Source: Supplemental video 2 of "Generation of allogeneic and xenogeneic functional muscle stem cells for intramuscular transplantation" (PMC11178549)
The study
The authors inject mouse pluripotent stem cells into mouse or rat embryos to make chimeras, isolate the donor-derived muscle stem cells (satellite cells) from their muscles, grow these as myoblasts, and test them in culture and after transplantation into dystrophic mice.

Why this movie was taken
It is part of the in vitro comparison of myotubes from control and chimera-derived myoblasts. The donor iPSCs came from Dmd-mdx; Pax7-nGFP mice and had their dystrophin mutation edited by CRISPR/Cas9; the host blastocysts were Pax7-CreERT2; Rosa26-lsl-DTA, a tamoxifen-inducible system for ablating host satellite cells. Whether this line came from a tamoxifen-treated chimera is not stated. Myoblasts were put through a differentiation protocol that produces multinucleated myotubes. Single greyscale panel that looks like transmitted light, with no fluorescent marker evident; 69 frames. No labels, clock or scale bar are visible in the frames seen; frame interval and scale are not given.

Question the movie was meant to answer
Do the differentiated cells show any movement or shape change during the recording, and if so, which cells and in what pattern?

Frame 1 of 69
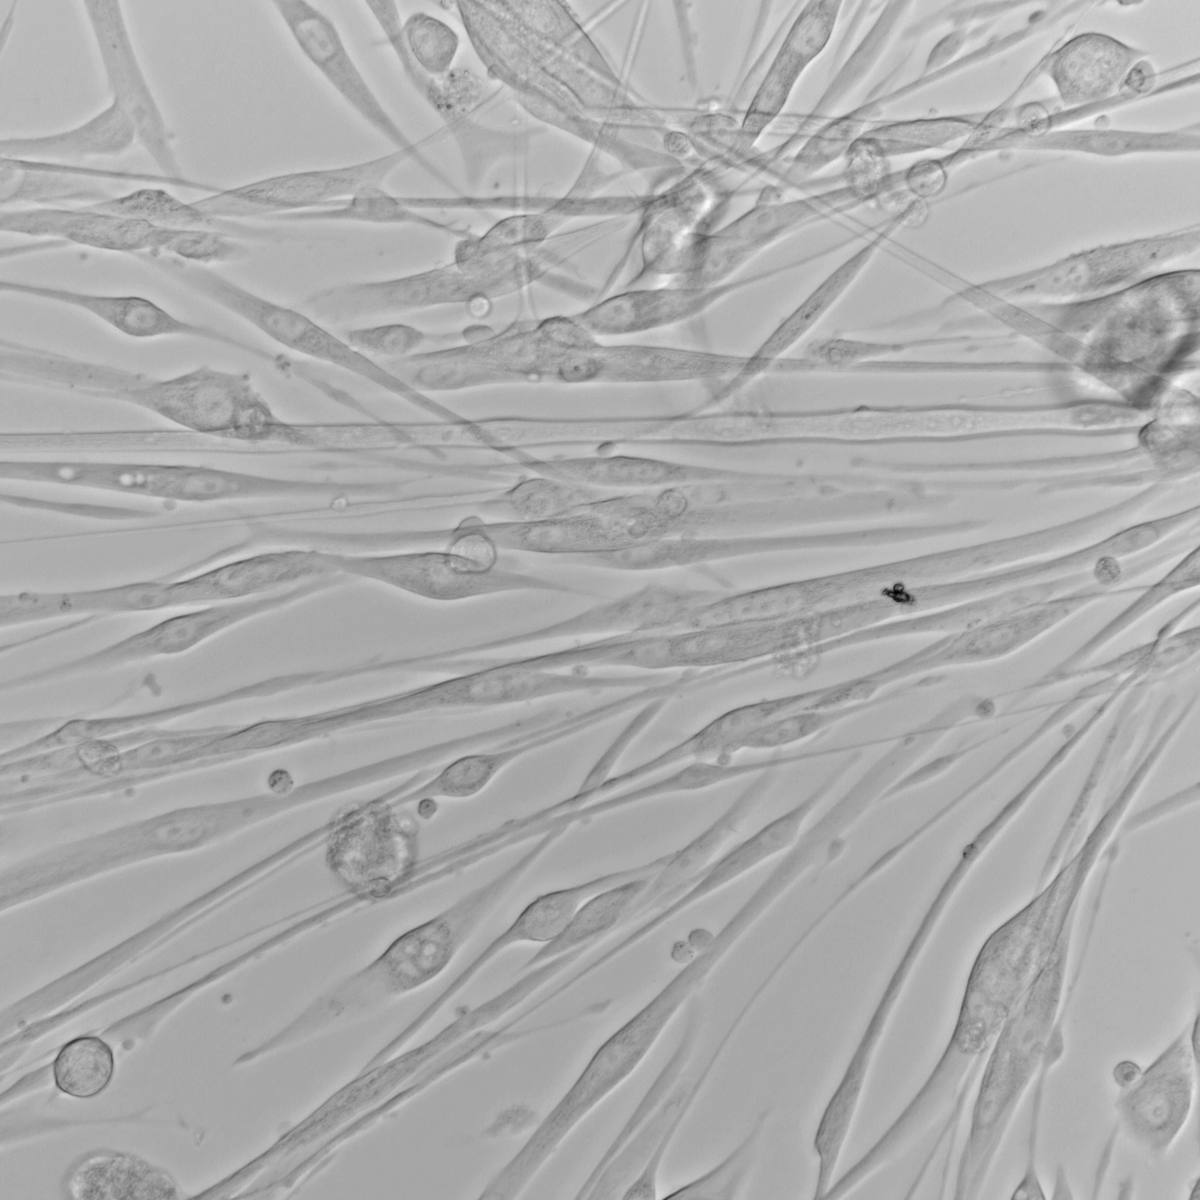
The culture has passed from proliferating myoblasts to a mixed population of differentiating muscle cells. Long, parallel-sided myotubes, some with several oval nuclei in a row, lie among slender spindle cells with a single visible nucleus, probably myocytes or myoblasts that have not fused. In other work, myoblasts leaving the cell cycle switch on myogenin, align, fuse and assemble actin and myosin into sarcomeres. A mature myotube can then depolarise spontaneously: its voltage sensors open ryanodine receptors, calcium leaves the sarcoplasmic reticulum, myosin pulls on actin, and SERCA pumps restore rest. Dystrophin, which the donor edit was meant to restore, ties cortical actin to the membrane complex and buffers it against that strain; transmitted light cannot show whether it is present.

Many cells converge on thick, out-of-focus masses that rise above the monolayer, probably myotubes or cell clumps partly detached and held by their attached ends, so tension may be pulling there. Scattered round, granular cells are probably dying or loosely attached. I cannot resolve convincing striations, and one still cannot reveal contraction. The movie will test whether myotubes shorten and relax, singly or together, and whether neighbours move actively or are merely tugged.

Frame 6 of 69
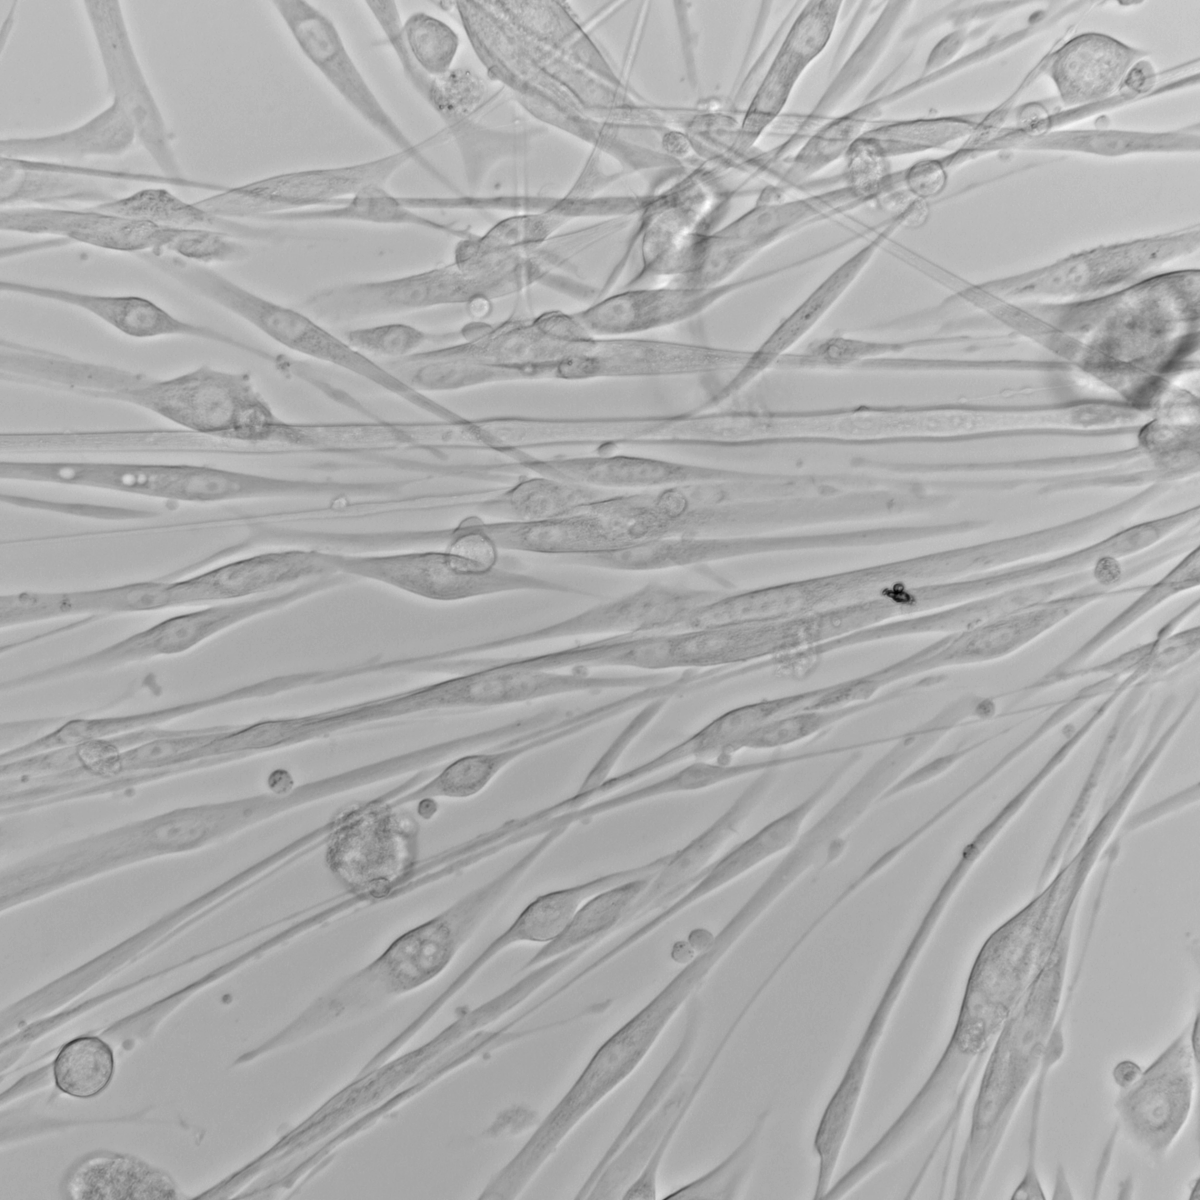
Several myotubes are already contracting, each on its own schedule, and the one below the raised central mass makes its first large movement at frame 6. It starts at frame 5 and peaks at frame 6, when its nuclear region and the small cell on its upper edge swing sideways toward the mass by roughly a tenth of the fibre's width. The broad myotube above the mass is drawn toward it in the same frames, so a shared activation, or a pull through the out-of-focus processes between them, is as plausible as shortening of the lower fibre alone.

At frame 4 that lower myotube also slides along its own axis toward the larger mass, just as the thin vacuole-bearing fibre beyond its far end shifts. A cell cluster level with the central mass, on its outer side, is drawn along its length at frames 4 and 5, and a speckled myotube beyond the cell with prominent nucleoli contracts at frame 3.

Such abrupt, local shifts fit calcium-triggered actomyosin shortening better than migration or fusion. The oblique spindle cell stays put and the long myotube beneath hardly moves, so drift is excluded.

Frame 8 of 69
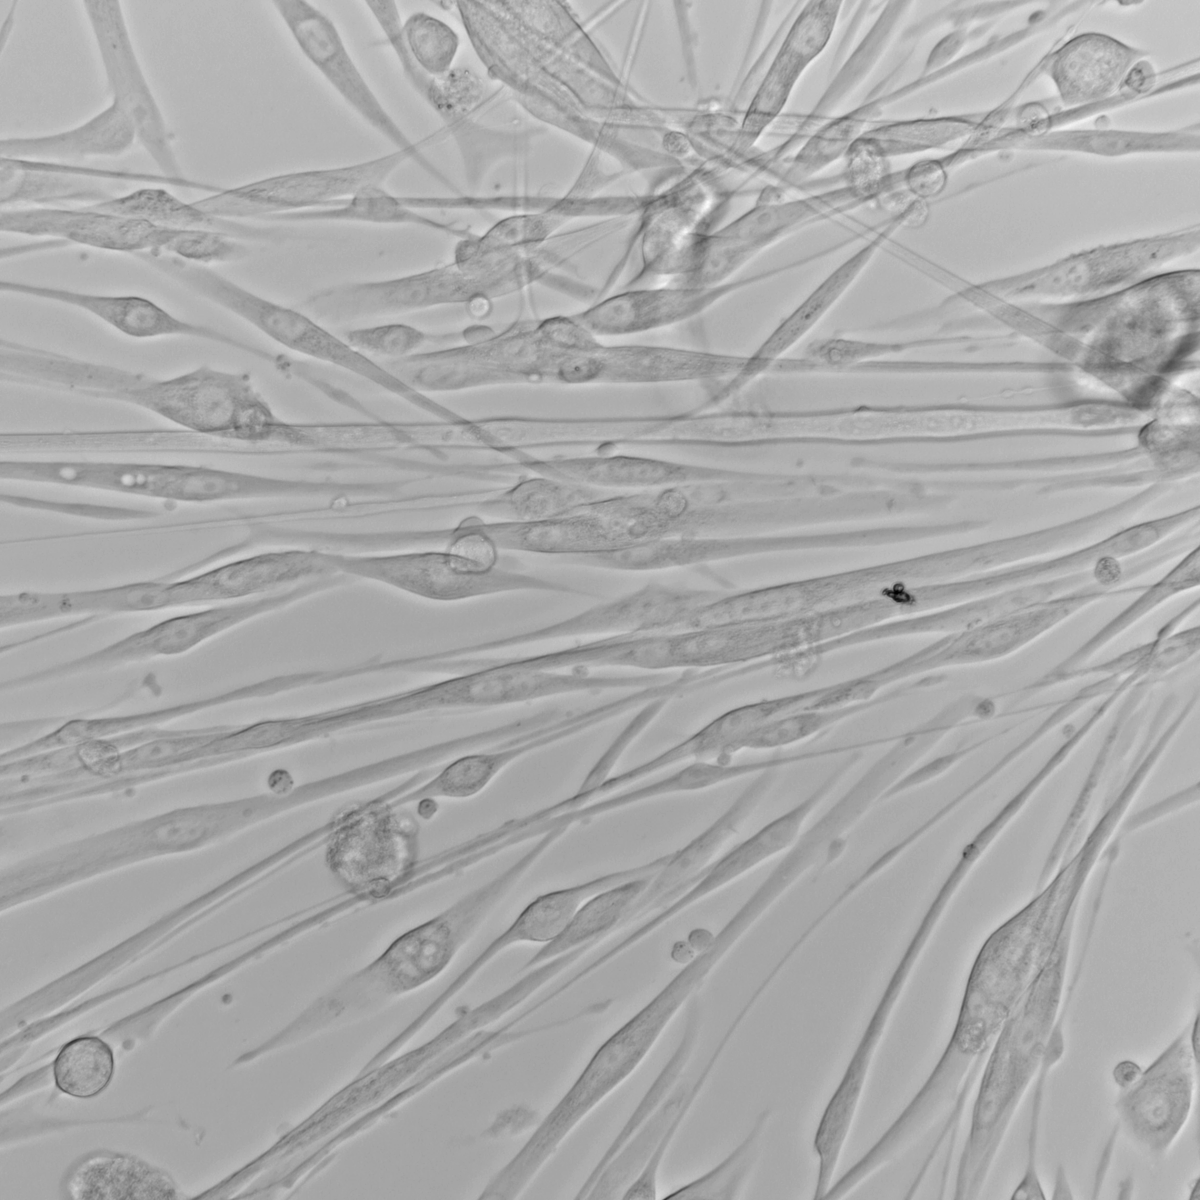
The myotube below the raised central mass relaxes from its sideways twitch, and the broad myotube above the mass returns with it. Most of the swing is gone at frame 7. At frame 8 the nucleus with the nucleolus moves a little past rest, toward the larger mass. This is a second axial pull, in step again with the vacuole-bearing fibre, so the two probably share a drive or a mechanical link. Between the nuclei and the thin far part of the lower fibre the distance shrinks slightly, as axial shortening would produce.

Other cells fire on different schedules. The speckled myotube contracts at frame 7, the outer cluster is drawn along its length again at frame 8, and the short spindle cell with one visible nucleus, near the vacuole-bearing fibre's lower neighbours, jerks at frame 8 for the first time.

Known physiology would explain the recoil by SERCA clearing calcium so that myosin lets go and elastic structures restore length; no calcium is measured. The raised mass barely moves, but that does not exclude a tug, because the thin processes over the fibre do move.

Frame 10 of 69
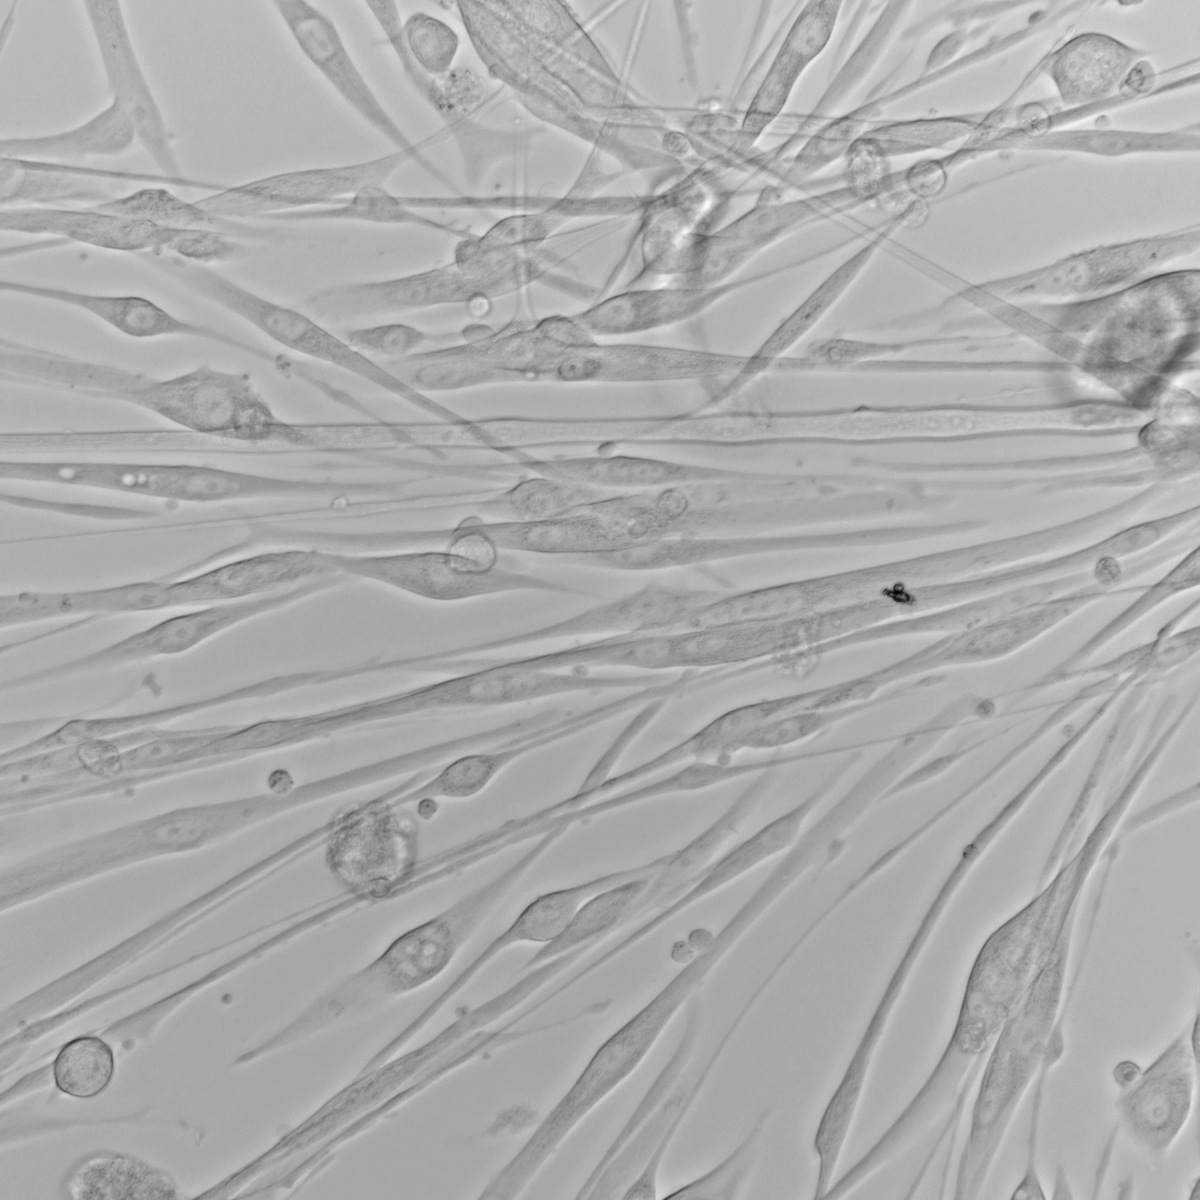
The twitching myotube returns to rest here, and by frame 10 the whole visible culture is briefly relaxed. The nucleus with the nucleolus, having slid toward the larger mass at frame 8, is back within a frame and then holds still with the small cell on its upper edge. The outer cluster is still drawn along its length at frame 9 and lets go by frame 10. The short spindle cell has recovered, and the speckled and vacuole-bearing fibres lie at their resting length.

The shared rest shows that each movement is a discrete event with a full return, rather than sustained contracture or damaged fibres unable to relax. The cells probably have low resting calcium, with elastic cytoskeleton and adhesions holding them at length. A coincidence of rests is expected when several cells beat independently, so it does not by itself mean that they are coordinated.

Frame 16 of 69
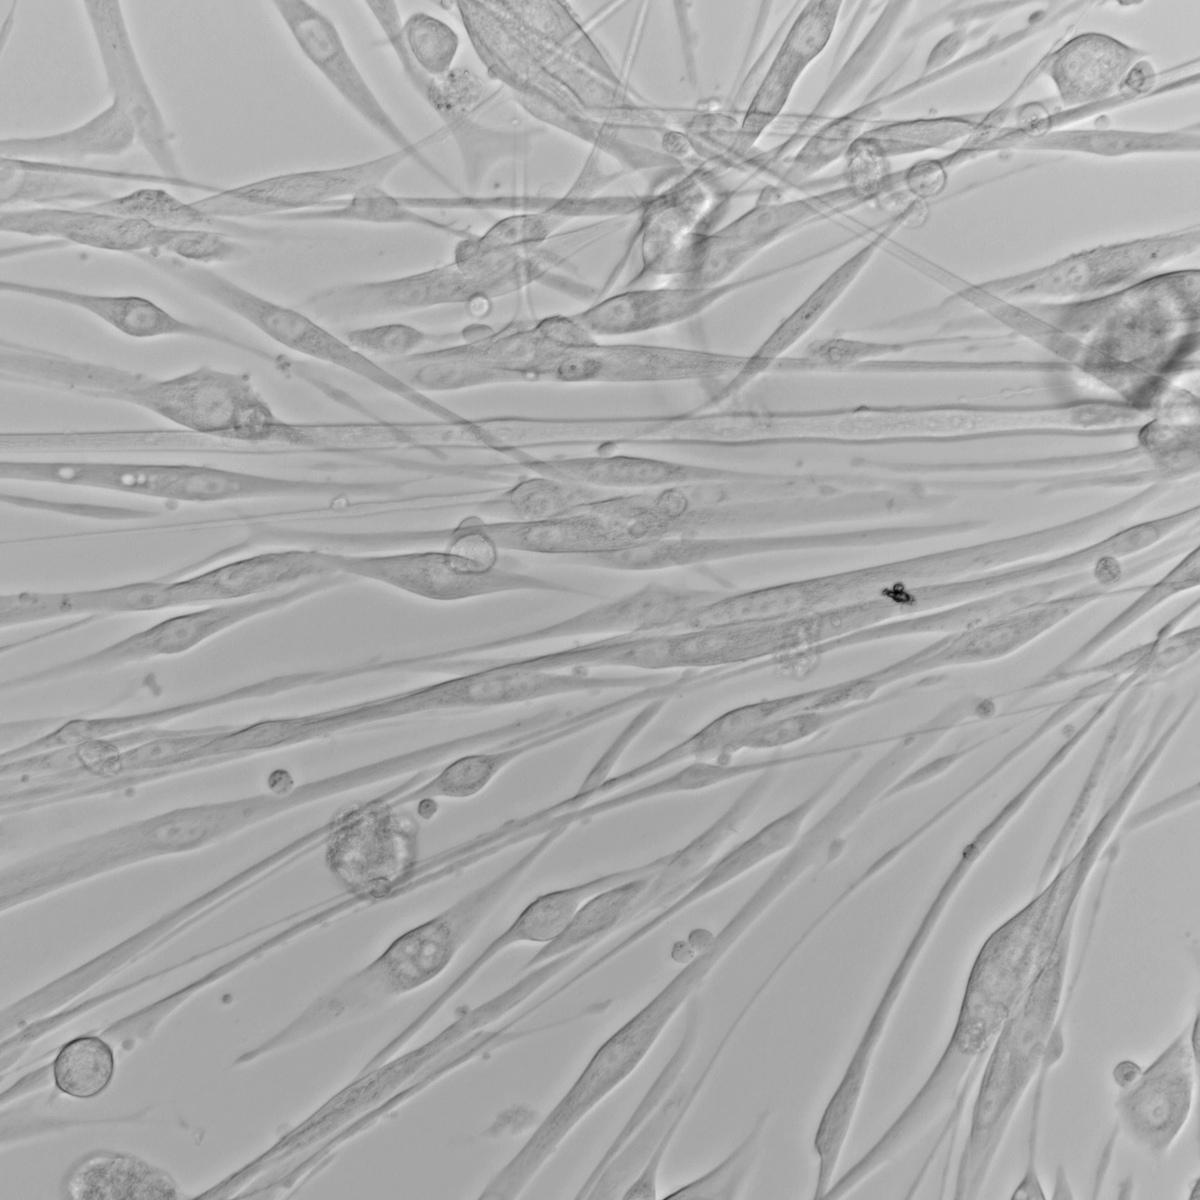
The myotube below the raised central mass twitches sideways again, clearly, at frame 12, nearly as far as at frame 6. The broad myotube above the mass again moves toward it in the same frame, and both are about halfway back at frame 13. The gap of six frames since the first event shows that the system fires repeatedly. Between these swings the lower fibre also slides along its axis at frames 11 and 15, in step with the vacuole-bearing fibre.

A new cell joins. The multinucleated fibre near the round granular cell, quiet until now, deforms sharply at frame 14, with its row of nuclei displaced and its edges shifted, and has mostly recovered by frame 16. The short spindle cell just above it jerks in the same frame, which could be a shared trigger, a tug or coincidence.

The outer cluster contracts at frames 13 and 16, and the speckled myotube at frames 11 and 14. These unmatched times suggest that most fibres fire from their own membranes or calcium stores. The oblique spindle cell stays still and the long myotube beneath nearly so.

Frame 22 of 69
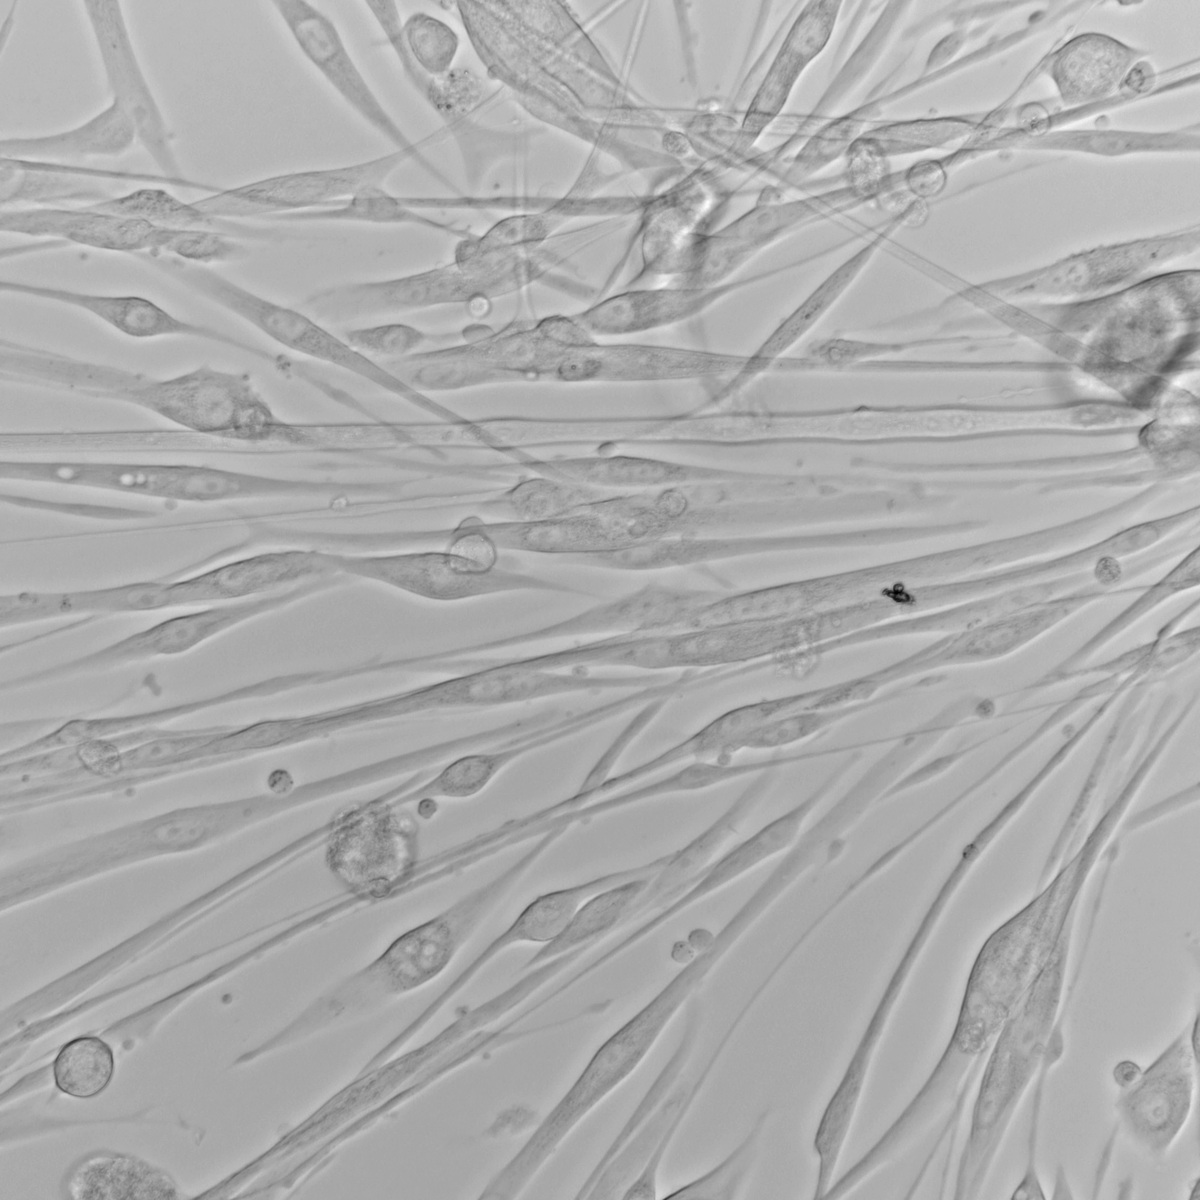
The myotube below the raised central mass fires a third clear sideways twitch at frame 20, eight frames after the last, and is largely back at frame 21. The broad myotube above the mass moves with it once more. With gaps of six and eight frames the swings look slow and roughly regular. The smaller axial slides toward the larger mass come faster, at frames 18 and 21, again together with the vacuole-bearing fibre, so this one myotube appears to carry two rhythms. One may be its own and the other imposed, but the frames do not say which.

The multinucleated fibre near the round granular cell contracts in its lower part at frames 17 and 18, soon after its upper part deformed. Either activation reached another segment or a second, overlapping fibre fired. It then relaxes gradually.

The short spindle cell jerks at frames 18 and 22, the outer cluster contracts at 20 and 22, and the speckled myotube contracts at 17 and 20. Spontaneous activity is therefore widespread, although many aligned cells, including the long myotube beneath, show no contraction of their own.

